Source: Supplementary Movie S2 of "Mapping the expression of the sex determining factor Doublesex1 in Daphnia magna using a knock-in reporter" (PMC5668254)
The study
The authors used TALENs to insert mCherry into one copy of the dsx1 gene of the crustacean Daphnia magna, leaving the other copy intact. dsx1 is a DM-domain gene already known to be needed for male trait development. They follow the reporter through the animal's life.

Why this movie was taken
It is one of three time-lapse movies of early development in this strain. Several whole embryos are filmed together, the same field in two panels: left, green, H2B-GFP, a ubiquitous nuclear marker used to follow anatomy and staging; right, red, mCherry, reporting dsx1 activity. Yolk can add red background. The printed clock runs from 04:05 to 26:57, apparently hours:minutes after ovulation, about 7 min per frame. No scale bar is visible. The caption gives only the movie number; the sex of each embryo is not labelled, and both sexes may be present. Embryos may turn or shift.

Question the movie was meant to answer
When and where, if anywhere, does reporter signal appear in each embryo as it develops, and do embryos differ?

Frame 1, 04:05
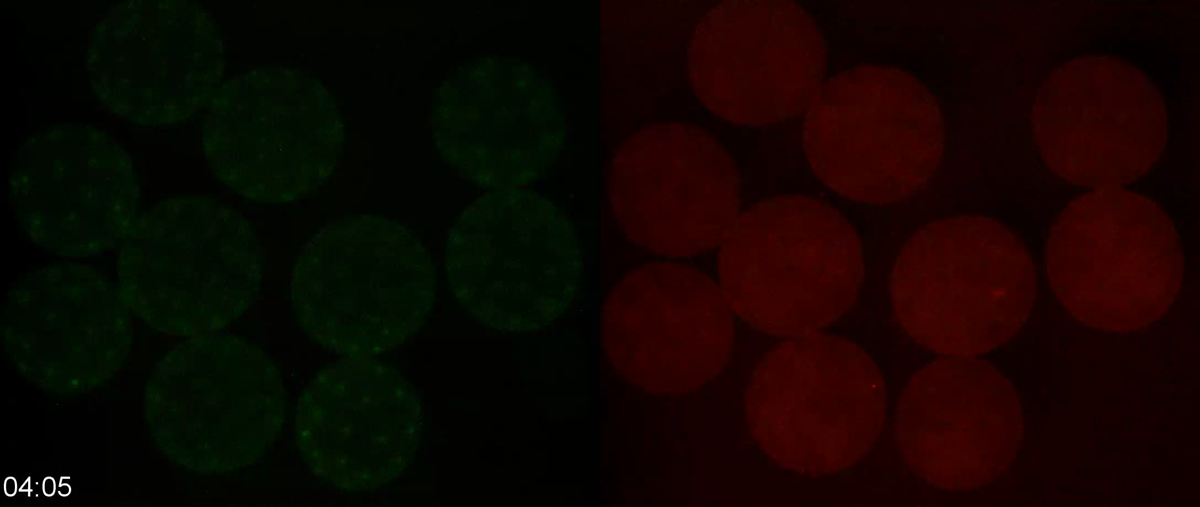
Ten *Daphnia magna* embryos are at cleavage stage, before any body plan has formed. Each is a yolky sphere, and H2B-GFP marks a sparse, spaced scatter of nuclei at or near its surface. *Daphnia* eggs are known to cleave superficially: nuclei multiply and settle around a central yolk mass, and gastrulation, the germ band and limbs follow. The nuclei are crisp in some embryos and faint in others, probably because of cell-cycle phase, depth or small differences in stage.

Sex in *Daphnia* is set by the environment rather than by sex chromosomes. A mother normally produces daughters parthenogenetically, but stress or juvenile hormone signalling makes her eggs develop as genetically identical sons. Males need Dsx1, a DM-domain transcription factor, to build male traits. mCherry inserted into one dsx1 copy reports when and where that gene turns on, while the intact copy should still supply Dsx1. The reporter lags the gene, since mCherry must be translated and mature.

For now no embryo shows patterned dsx1 activity. The mCherry channel holds a smooth glow across every egg, as yolk autofluorescence would give, and the one or two bright specks do not match the nuclear array. Future males and females cannot yet be told apart.

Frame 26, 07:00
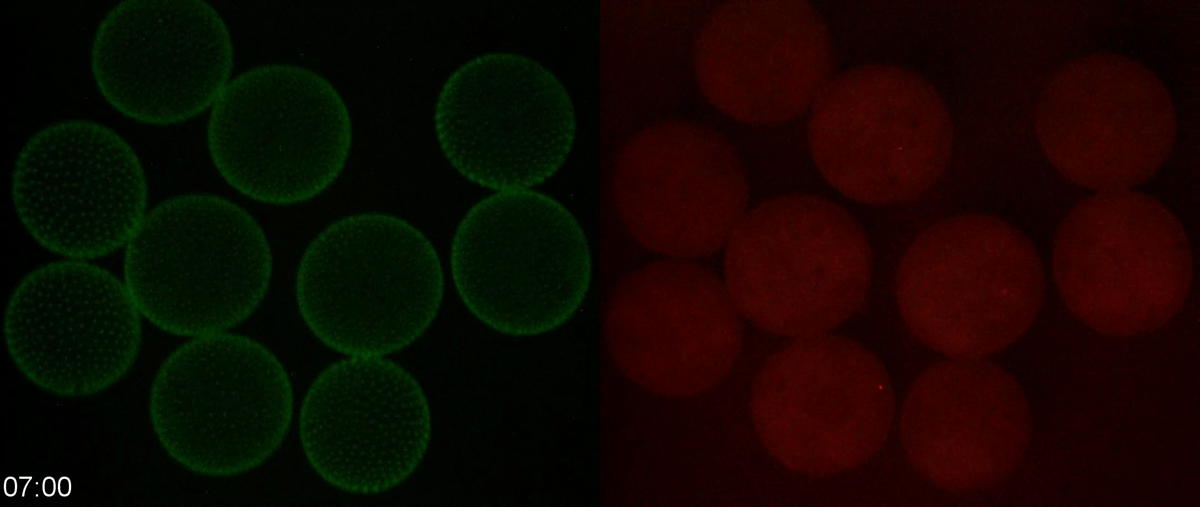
The embryos have multiplied their few scattered nuclei into a dense, evenly spaced blastoderm around the yolk. H2B-GFP now marks many small, close-set nuclei and a continuous bright rim, as expected if they lie in a surface layer. Total signal also rises, probably because H2B-GFP made from maternal or early zygotic mRNA loads onto the growing amount of chromatin.

Nuclei sharpen and fade together within each embryo, which suggests near-synchronous division cycles with chromatin condensing and decondensing. The embryos are out of step: six show crisp arrays at 05:29 while the two leftmost, the upper right and the lowest right are faint; by 07:00 those four are crisp and the six look finer and hazier. The four probably lag by part of a cycle, perhaps coming from another clutch. This staging difference does not reveal sex.

dsx1 still shows no patterned activity: mCherry remains an even yolk-like glow, and its few specks do not follow the nuclei. No embryo has visibly begun gastrulation.

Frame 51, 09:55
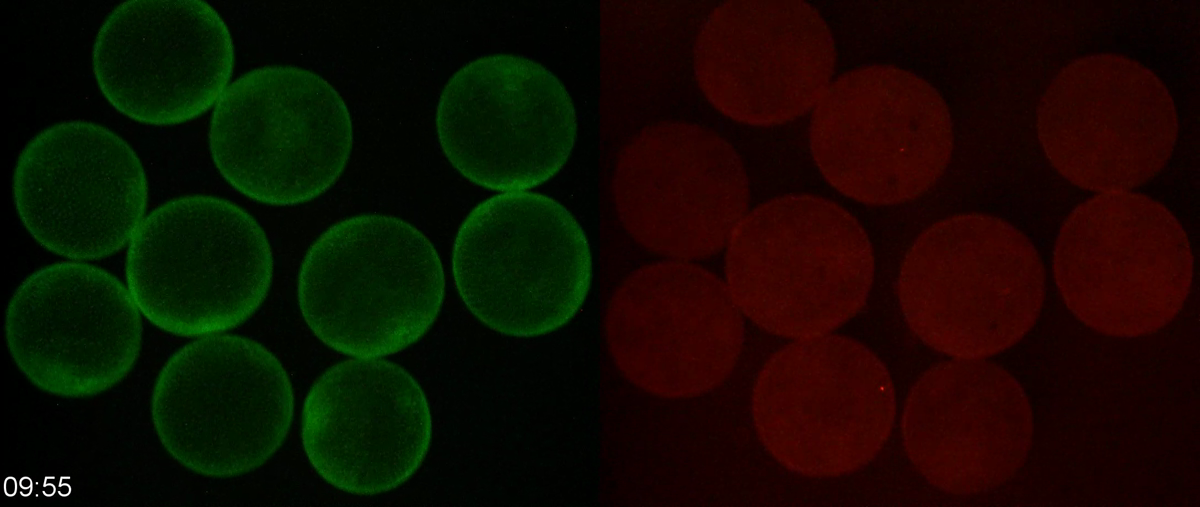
The embryos are probably gastrulating. From about 07:56, H2B-GFP nuclei crowd into one region of the blastoderm, and by 08:31 six embryos have a distinct dense patch. The upper-centre embryo shows it face-on as a ring around a darker centre, as an open blastopore would look, while others show it near the edge. By 09:27 the ring has blurred into a broad haze, and the other patches have also widened and softened. This fits internalised cells spreading under the surface as the blastopore closes, though single cells cannot be followed. In *Daphnia*, a ring-like gastrulation zone and such ingression are known to supply mesendoderm (PMC4108089). The four embryos without a clear patch may be late or have that side turned away.

Three embryos that seemed behind at 07:00 form patches by 08:31 with the rest, so their lag is small. H2B-GFP keeps rising, probably from zygotic expression and more nuclei.

mCherry marks none of these patches, so dsx1 activity is undetectable at this stage and the sexes remain indistinguishable. The two leftmost, the upper right and the lowest right embryos glow somewhat less in this channel than their neighbours, but they have done so since 04:05 and no embryo has brightened, so differences in yolk or clutch explain this better than dsx1.

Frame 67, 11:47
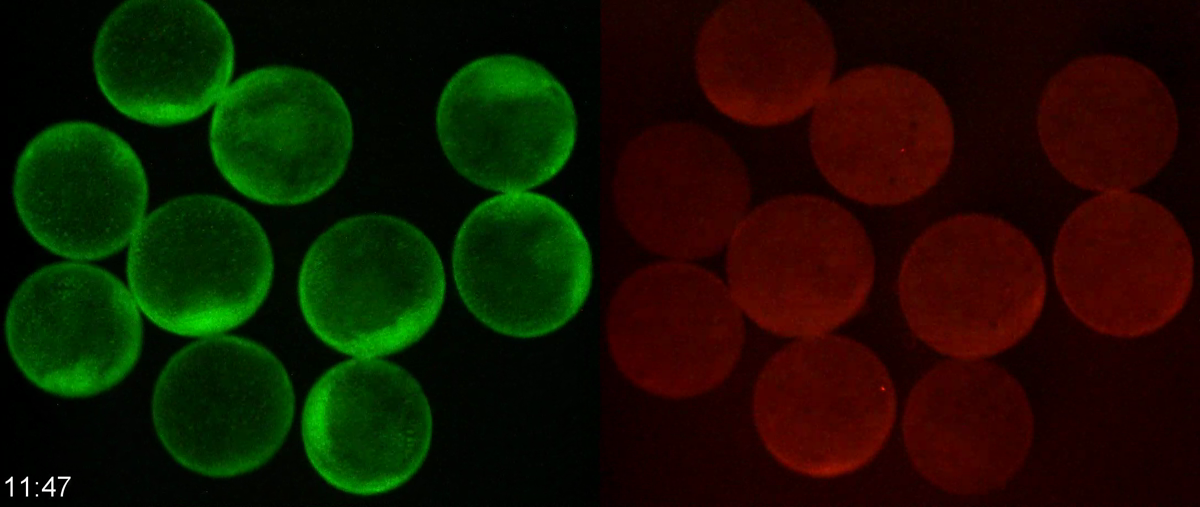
The embryos continue gastrulation, and six of them start to raise dsx1 activity. In the upper-centre embryo, a small H2B-GFP patch appears off-centre at 10:30, is distinct by 10:51, then extends across the centre and blurs by 11:47. Similar patches broaden along the edges of several neighbours. The directional spread suggests a moving cell mass, either internalised mesendoderm advancing under the ectoderm or a cumulus, which other work places beside the invagination in *Daphnia* (PMC9043111). Local division or crowding within the surface could contribute. The lower-centre embryo's patch may face away.

mCherry climbs by about 30–50% from 09:55 in six embryos, against 15–30% in the two leftmost, the upper right and the lowest right. In the top, middle-left and centre embryos the rise is local: from about 10:20–11:05 it gathers over the nuclear-dense edge, where it reaches 1.4–1.9 times the embryo's typical level. GFP bleed-through fits poorly, because the bright patches of the upper-centre and upper-right embryos gain little mCherry. This is probably early dsx1 activity. Two of the dim four also gain 1.2–1.3 times over their dense patches, which tissue thickness or weak early dsx1 expression, reported in females of this strain (PMC9043111), could give. The dim four also lagged earlier, so the groups may be different clutches, possibly of different sex.

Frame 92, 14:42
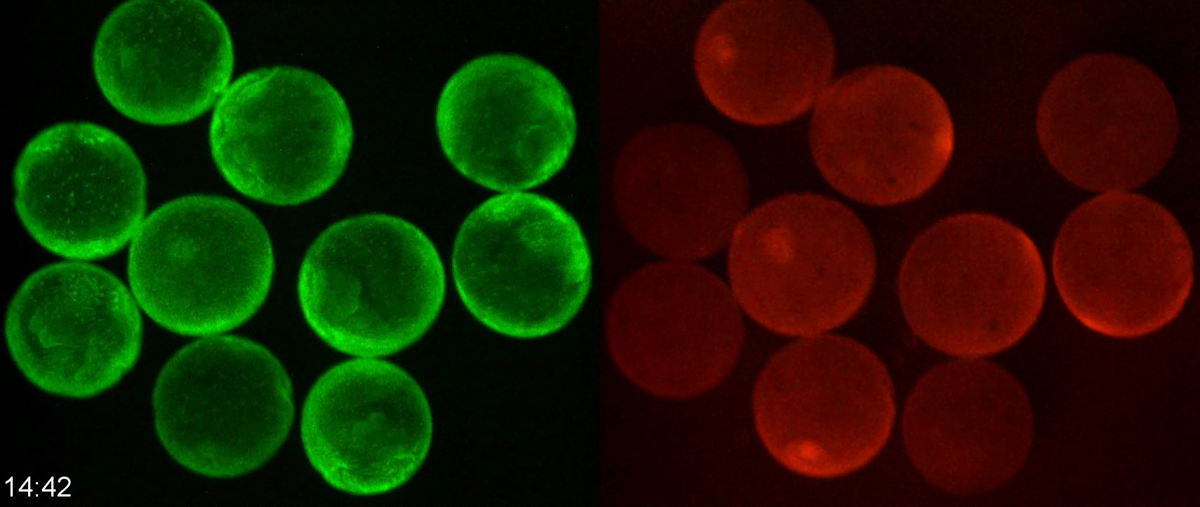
The six brighter embryos have now gathered dsx1 activity into discrete cell groups, seen clearly in three. In the middle-left embryo, mCherry is a faint smudge just inside the nuclear-dense half at 12:15, then sharpens while shifting away from that edge by about 0.3 embryo diameters, and stops near 14:00. By 14:42 it overlies a compact H2B-GFP patch. The spots in the top and lower-centre embryos sharpen similarly, while others show edge-on signal. The coherent shift suggests a migrating cell mass, though successive activation in neighbouring cells could look similar. Other imaging of this strain describes two dsx1-positive groups in males: a cumulus that moves toward the blastopore and fades, and a second that leaves the blastopore for the posterior (PMC9043111). A group that brightens as it leaves the dense edge fits the second better.

The two leftmost, upper right and lowest right embryos stay dim without a comparable spot. The lowest right has a central H2B-GFP mass without matching mCherry, arguing against bleed-through, and yolk would not form such spots. The six are therefore probably males and the four females, though females of this strain are reported to carry a weaker version of the early pattern, so dim need not mean silent.

Embryos in both groups also develop curved, lobed H2B-GFP areas, probably the Scheitelplatten, the paired first landmark of the head in *Daphnia* (PMC4108089), so delay alone poorly explains the missing reporter.

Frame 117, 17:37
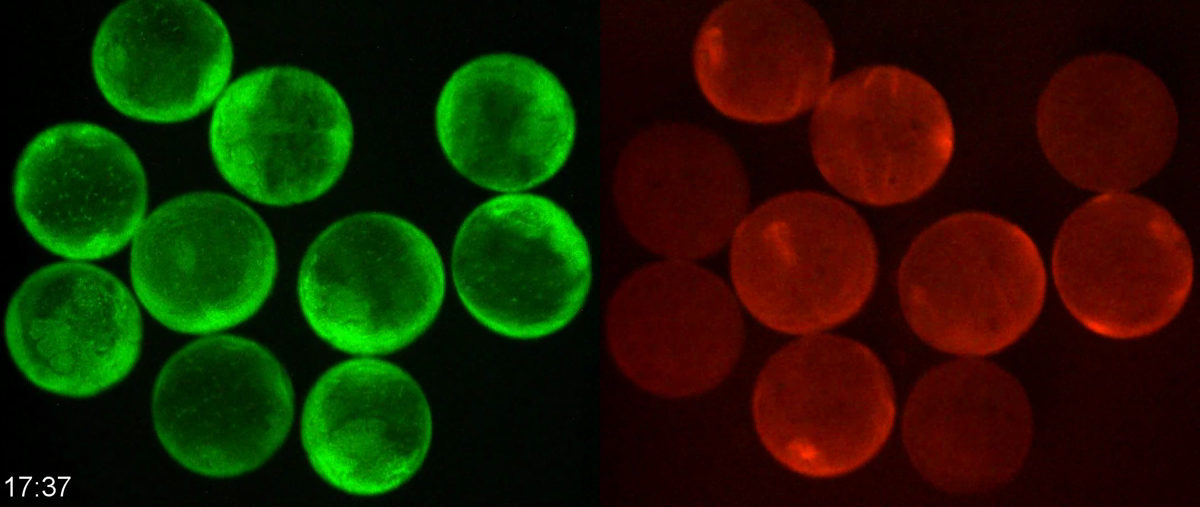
The embryos are laying out their body axis, and dsx1 activity is spreading from one posterior group to new sites along it. In the upper-centre embryo, two dense H2B-GFP lobes widen and gain a firm edge by 16:41, and a midline is clear between them by 17:09, reaching toward the opposite pole. These are probably paired head lobes on a bilateral germ band. Its strongest mCherry sits at the far end of that midline, where the posterior growth zone would form.

A second dsx1 domain also appears. From about 16:06, faint mCherry arcs form on both sides of the upper-centre embryo just behind its head lobes, and by 17:37 a further stripe lies behind them in the trunk. The stripes match the nuclear pattern only partly, so neither bleed-through nor dense tissue explains them well. The head-trunk boundary is a reported dsx1 site in males (PMC9043111). The centre embryo gains a spot beside its head lobe and trunk stripes, and the lower-right neighbour of the dim upper-right embryo gains a second, fainter focus, perhaps the same domain.

In the middle-left embryo, the round mCherry spot stretches from about 16:13 into an oblique streak reaching beyond its still-compact H2B-GFP patch. Cells may be leaving the migrating mass, or neighbours may be activating dsx1.

All four presumptive females lack such sites, although the lower-left one forms well-defined lobes, strengthening the sex-based reading over developmental delay.

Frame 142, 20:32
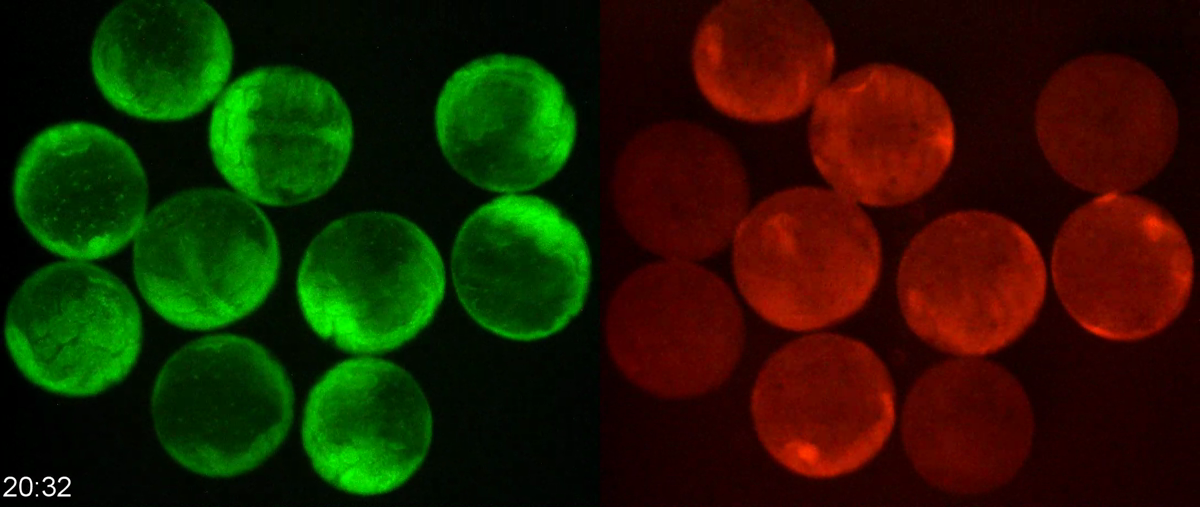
The embryos are extending and probably beginning to segment their germ bands. In the middle-left embryo, the compact H2B-GFP patch lengthens between 17:37 and 19:01 into a midline band reaching the dense, folding tissue at the edge, with flanking tissue thickening by 20:32. Convergent extension or growth-zone proliferation could drive this, but cell paths are not resolved. In the upper-centre embryo, the head region brightens, the midline becomes more sharply bounded, and faint transverse bands form across the trunk, probably early segments.

dsx1 activity takes on a segmented pattern. In the upper-centre embryo, the mCherry arc at the head-trunk boundary strengthens and by about 19:00 three finer stripes follow it down the trunk. They show little match to the H2B-GFP bands, so they probably report expression rather than crowded nuclei. The centre embryo's stripes and lateral spot also strengthen, and the top embryo gains a streak opposite its first spot. The second focus in the lower-right neighbour of the dim upper-right embryo becomes a compact spot, suggesting continued local expression or cells gathering there.

The posterior domain persists. In the middle-left embryo, mCherry softens from a streak into a diffuse patch at the end away from the folds, supporting posterior identity. Cells may be dispersing or diluting stable mCherry while the surrounding tissue brightens.

The presumptive females remain without stripes or foci while the lower-left one develops deep grooves, so morphogenesis proceeds without detectable patterned reporter.

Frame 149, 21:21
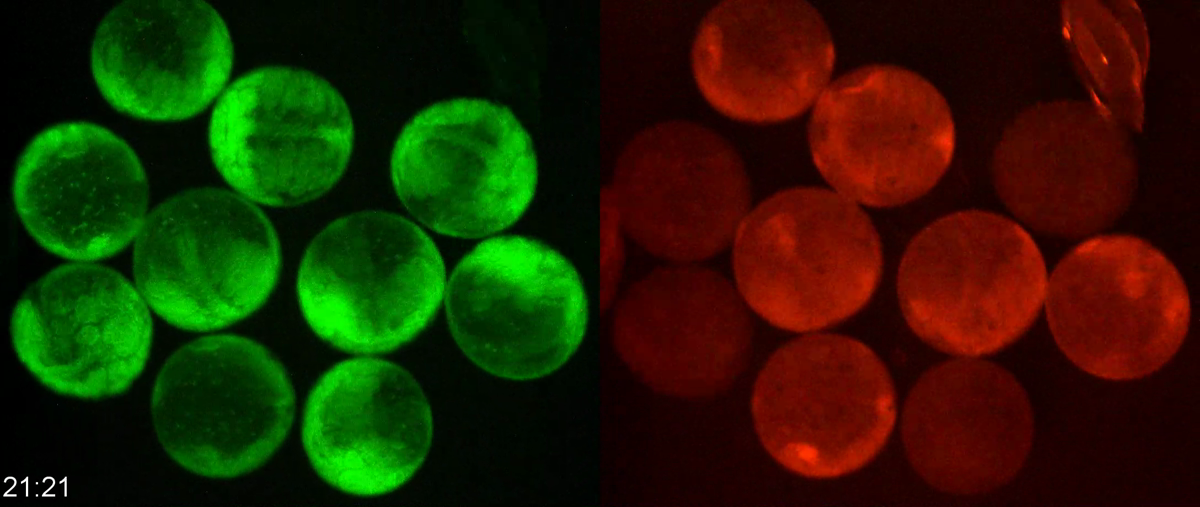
Two presumptive females shed their outer egg membranes. The lower-left embryo shifts by 21:07 within a bright-edged envelope, and by 21:14 it has turned, with a detached sheet beside it. The upper-right embryo squeezes out of shape at 21:14, then rounds up by 21:21 next to a crumpled, empty case. In *Daphnia*, water uptake is thought to swell the embryo until this stiff shell splits; rapid release after slow development fits stored tension. A thinner inner membrane normally remains, so this is not final hatching.

The shell glows in the mCherry channel but carries almost no H2B-GFP, so its signal is probably autofluorescence, not dsx1 activity. Both embryos expose new folded tissue as they turn, yet no mCherry focus appears, making a hidden spot less likely. Because these two shed first, they at least are not delayed.

The escaping upper-right embryo probably pushes and turns its lower neighbour, bringing that male-like embryo's dsx1-positive spot inward from its edge. The other embryos barely change.

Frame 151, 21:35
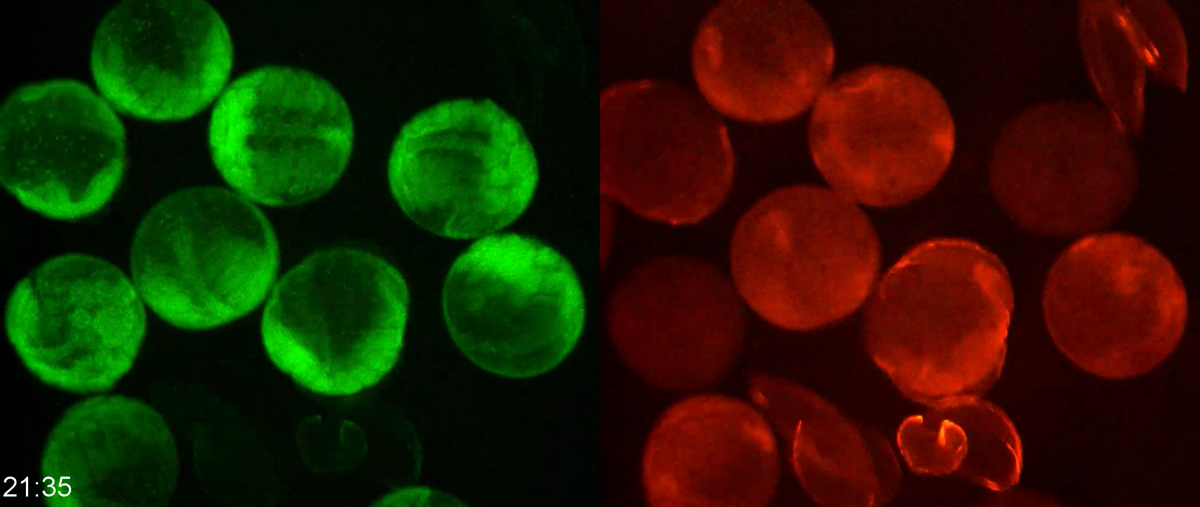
The embryos continue losing their outer shells, now on both sides of the dsx1 divide. The male-like lower-centre embryo and the female-like lowest right embryo bulge and shift at 21:28, with bright shell edges; by 21:35 they have moved off, leaving split, nearly H2B-GFP-free cases. The male-like centre embryo and the upper of the two leftmost female-like embryos now deform or shift inside bright-edged shells. Osmotic swelling probably brings each shell to its breaking point, though jostling by neighbours could help trigger rupture.

The new bright mCherry rims are shell autofluorescence, not new dsx1 activity. The lower-centre embryo's bright spot leaves its lower edge as the embryo turns, and a softer patch appears on its opposite side, so rotation explains this better than rapid loss of mCherry. The upper-left embryo exposes scalloped tissue without a focus.

All four presumptive females have begun shedding, against two of six males. The gap is only minutes, so timing hardly separates the groups, but it shows that none of the four is held back in development.

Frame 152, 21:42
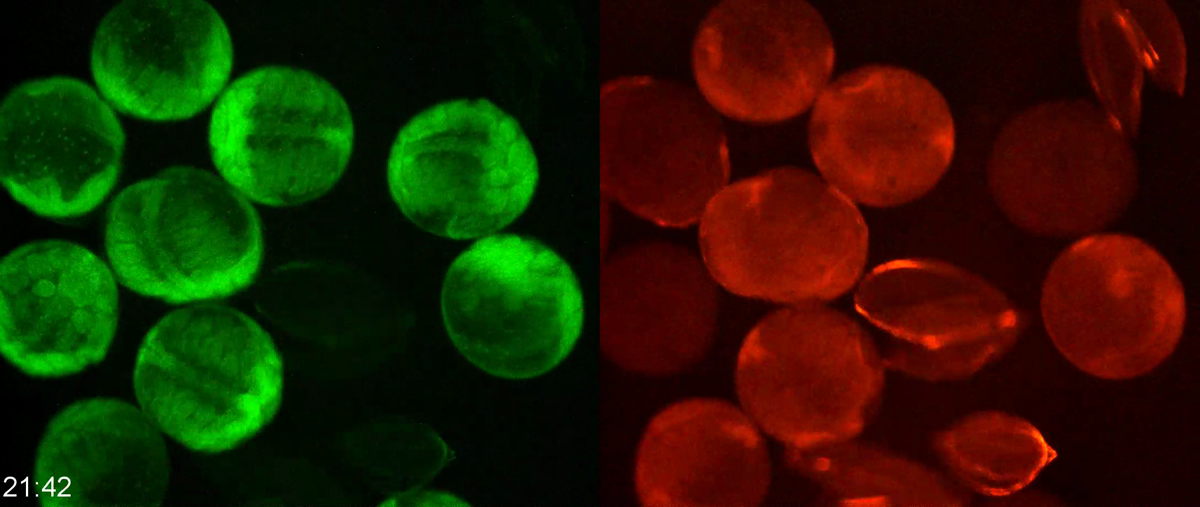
The male-like centre embryo completes shell shedding within this interval: it was bulging inside a bright-edged case at 21:35, and it now lies free beside an empty, lens-shaped shell with almost no H2B-GFP. The middle-left male has begun too, stretching into an oval inside a bright-rimmed envelope and probably shoving the dark lower-left embryo aside. Three of six presumptive males have therefore started or finished, so shedding timing barely separates the sexes. The upper-left female-like embryo is still inside its shell.

The freed embryo has turned, exposing a midline with faint transverse texture on both sides, probably early segments, and dense H2B-GFP tissue at one end that resembles the head region. Its mCherry is slightly stronger at the edge near the opposite end, which fits posterior dsx1 activity, although shell glow and tilt make this tentative. The middle-left embryo also keeps a brighter patch near the end of its midline away from the dense folds. These repositioned signals probably reflect rotation, not new expression.

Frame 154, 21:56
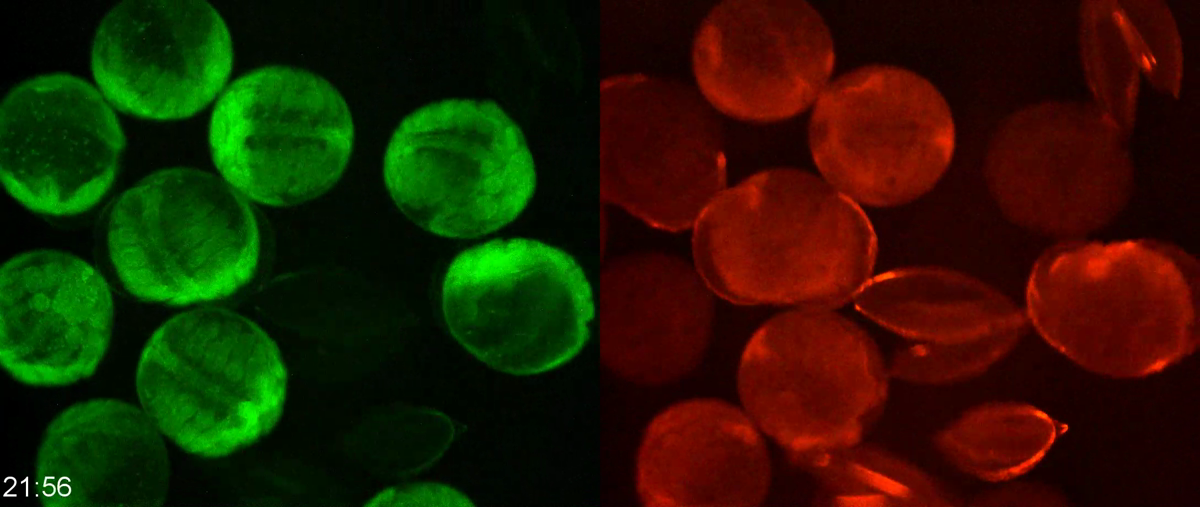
The male-like embryo below the dark upper-right female is now leaving its outer shell, so at least four of the six presumptive males have begun or finished. It is a smooth sphere at 21:42. By 21:49 it has abruptly bulged and turned inside a bright-rimmed case, then changes less by 21:56. A sudden give followed by slower settling fits a shell that yields under stored swelling pressure, though the rupture itself is not seen. The turn brings a scalloped H2B-GFP margin into profile, probably early segments or limb buds.

Its mCherry patch moves toward the edge together with the dense H2B-GFP tissue it overlay, so rotation explains the shift better than new dsx1 expression; the glowing shell may add brightness there.

The middle-left male becomes rounder while its shell stands away from it, leaving a clear gap, as if the embryo were relaxing from a loosening case. The upper-left female-like embryo makes little progress, and no presumptive female gains an mCherry focus.

